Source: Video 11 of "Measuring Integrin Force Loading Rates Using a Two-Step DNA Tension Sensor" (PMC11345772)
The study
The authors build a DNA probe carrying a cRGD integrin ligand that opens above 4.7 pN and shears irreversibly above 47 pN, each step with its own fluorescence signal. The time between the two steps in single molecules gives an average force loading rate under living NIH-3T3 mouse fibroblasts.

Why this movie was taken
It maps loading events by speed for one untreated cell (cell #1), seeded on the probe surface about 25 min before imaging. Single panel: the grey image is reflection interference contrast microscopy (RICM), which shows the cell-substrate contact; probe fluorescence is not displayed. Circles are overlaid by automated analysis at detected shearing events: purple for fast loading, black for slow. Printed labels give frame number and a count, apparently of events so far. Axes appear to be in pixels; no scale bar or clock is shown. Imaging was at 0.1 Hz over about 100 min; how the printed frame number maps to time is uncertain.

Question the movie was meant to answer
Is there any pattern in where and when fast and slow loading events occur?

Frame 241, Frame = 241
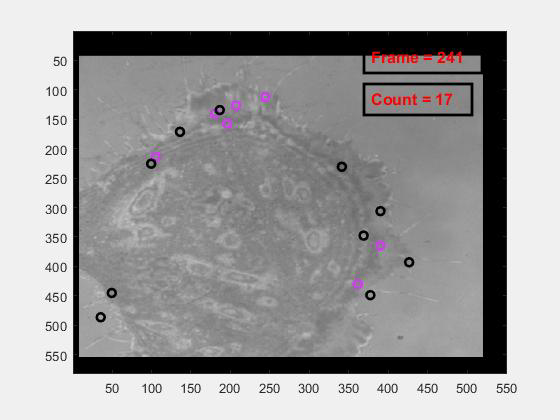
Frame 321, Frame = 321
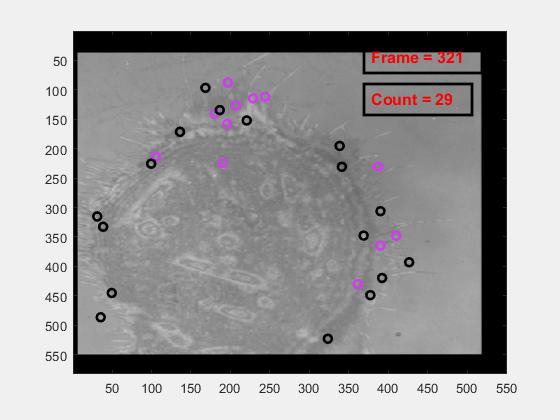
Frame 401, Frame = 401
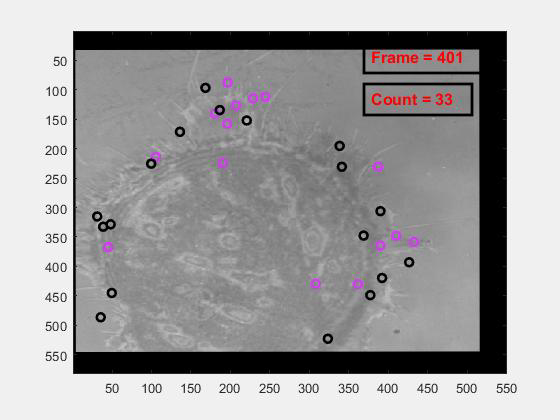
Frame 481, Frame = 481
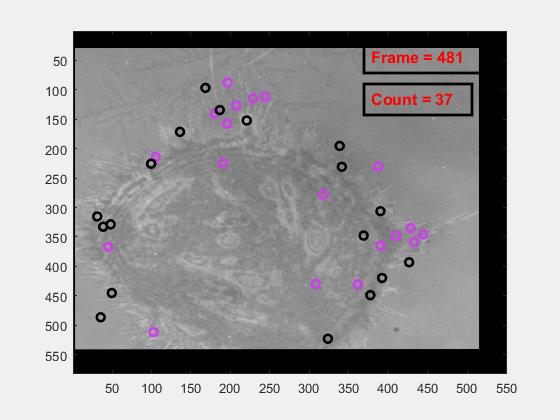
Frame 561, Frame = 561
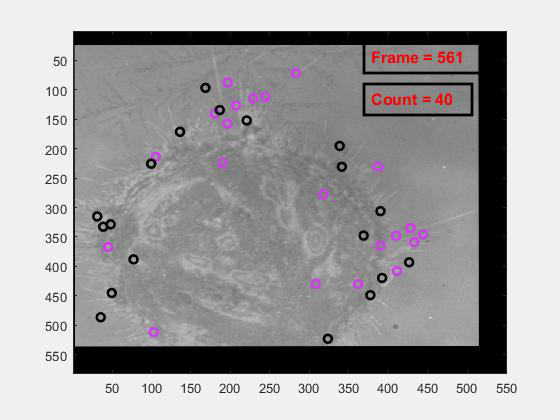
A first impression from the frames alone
Late integrin ruptures arrive in short bursts shared by distant parts of the cell. After frame 321 the count is flat, then steps repeatedly: 29 at 345, 31 at 363, 33 at 381, still 33 at 417, 35 at 435, still 35 at 453, 37 at 471, still 37 at 489, 40 at 509. All 11 late ruptures therefore fall in about four groups roughly 35-60 frames apart (about 6-10 min at 10 s per frame). Every group includes sites on opposite flanks or at the edge and in the interior, and an earlier group (21 to 26 between 273 and 289) was also scattered. Separate local adhesion failures would not readily line up like this. Pulses of cell-wide myosin II tension, for example RhoA- or calcium-driven, could do it (inference). With 11 events, chance or a focus or detection fluctuation remains possible.

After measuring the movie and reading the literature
Late rupture bursts look like chance clumps
In one fibroblast, 11 of 40 probe ruptures arrive late in four small, widely scattered groups, but chance with a slowly changing rate gives a run this grouped in roughly 40-50% of simulations, so cell-wide force pulses are not shown.

The tests that would show a cause cannot be run here: no myosin, RhoA or calcium reporter and no visible off-cell probes. The statistical tests that can be run mostly go against bursts, with exceptions stated below.

A fibroblast pulling on its substrate shears 47 pN probes one at a time, mostly at its rim. In cell 1, 11 of 40 ruptures come late, in four groups: 353, 359, 365, 367; 427, 429; 461, 471; 499, 503, 509. The reader's first two steps are one group lasting 140 s. Spacings are irregular, and sites within a group lie up to 15-42 um apart.

Taken alone, those 11 are nominally grouped (P = 0.049 against uniform; 0.02-0.055 by jitter). But the window was picked after seeing it. A run of 11 this grouped turns up somewhere in 49-50% of smooth-rate simulations and 38-44% of jittered records. All 40 events together show no excess of close pairs: 11 against 15 expected within 4 frames, 33 against 34 within 10. Wide scatter is no evidence of coordination: random pairs on this cell are about 24 um apart, and pairs close in time are no different.

Fig. S24 adds a more biological point. Three of the four ruptures in the first group had loading times of 60, 70 and 480 s. One probe had been loaded for eight minutes while others had just opened. They did not begin loading together, though a shared final tug remains possible (inference). RICM focus and intensity are steady at the events.

Of four other cells, none shows repeated scattered bursts; two are too sparse, and cell 3 fits a smooth rate. Cell 5 goes partly against me: nine ruptures appear over frames 10-13 at scattered sites, more tightly than jitter gives. This is one episode while the cell spreads and its rear starts to withdraw, with no excess afterwards. Whether it is a contraction or the start of detectable rupture is untested.

The paper reports no obvious correlation of loading rates in space or time, and I found no burst analysis; Fig. S25 has no absolute times. RhoA contraction pulses in the nearest contraction paper are local.

Verdict: real count steps in one cell, best read as chance clumps. Synchrony of a quarter of events would be caught only about 30% of the time, so a weak effect is not excluded.

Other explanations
1. Cell-wide myosin II / RhoA / calcium pulses. For: groups span opposite flanks; late-only jitter P 0.02-0.05; cell 5's early multi-site cluster. Against: no excess over 40 events; different loading onsets in 3 of 4 members of one group; no repeat in cell 3 or later in cell 5. Pulses in the contraction paper opened are local. About 5%.

2. Focus, illumination or detection fluctuation. For: detection criteria such as the 2-frame coincidence rule could gate events, and the probe channel is not visible. Against: RICM is steady at the events; donor loss and FRET gain must coincide, with two exposures averaged. About 5%.

3. Real slow changes in rupture rate with spreading and retraction. For: cell 1's peak near frame 285 and silence after 509; cell 5's activity concentrated in frames 10-56 while it spreads and its rear withdraws. Against: it does not by itself make four short groups. About 10% as an added cause.

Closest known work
Nearest is the source itself, PMC11345772 (passages opened): same events; loading rate compared informally with place and time; no burst statistics found. What is left as new is only a negative statistical check on one cell, not a finding.

PMC10977658 (passages opened): DNA tension sensor in fibroblasts with time-resolved rupture; force events occur while local paxillin rises. Differs: no test of synchrony between distant sites in the passages read.

PMC11950791 (passages opened): review; notes temporal oscillations of integrin tension with hairpin probes and early/late loading-rate differences. Differs: no cell-wide synchronised ruptures in the passages read.

PMC7710677 (passages opened): RhoA/GEF-H1/myosin contraction pulses in cells. Same kind of driver; pulses are local, rupture not measured.

PMC4766498 (beginning opened): RhoA fluctuates at sub-minute, micrometre scale at fibroblast edges. Differs: local, no tension probe in the passages read.

PMC9989885, PMC5309899, PMC5477492 (not opened, abstract openings only): imposed optogenetic RhoA activation raises traction; plausibility only.

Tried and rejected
- Periodicity: spacings of about 67, 38 and 38 frames are not regular; four groups cannot support a period.
- Focus or intensity jumps in RICM: none at the late events. Off-cell background texture rises from about frame 390 on, with steps near 490-500, close to the last group; on-cell sharpness does not change with it.
- Cell 5's cluster as a replicate: real by jitter, but one episode at the onset of detection. Pairs close in time are not farther apart than shuffled pairs, and there is no excess after frame 13. It precedes the field jump at frame 22. The maximum of 4 timed events in one frame alone is not significant (P = 0.11). The cell 5 frame interval was not found.
- Post hoc, not pursued: 9 of 11 late events are 'fast' against 12 of 29 earlier (Fisher P = 0.034).
- Limits: two cell 5 events under the label are untimed (31 of 33 used). A check's colour tracer gave a wrong onset for two circles because of neighbouring circles ((48,328), (444,345)); times are from a check and Fig. S24. Folders that look like other decoded videos were on the disk; I listed them but used only the five opened in this session.

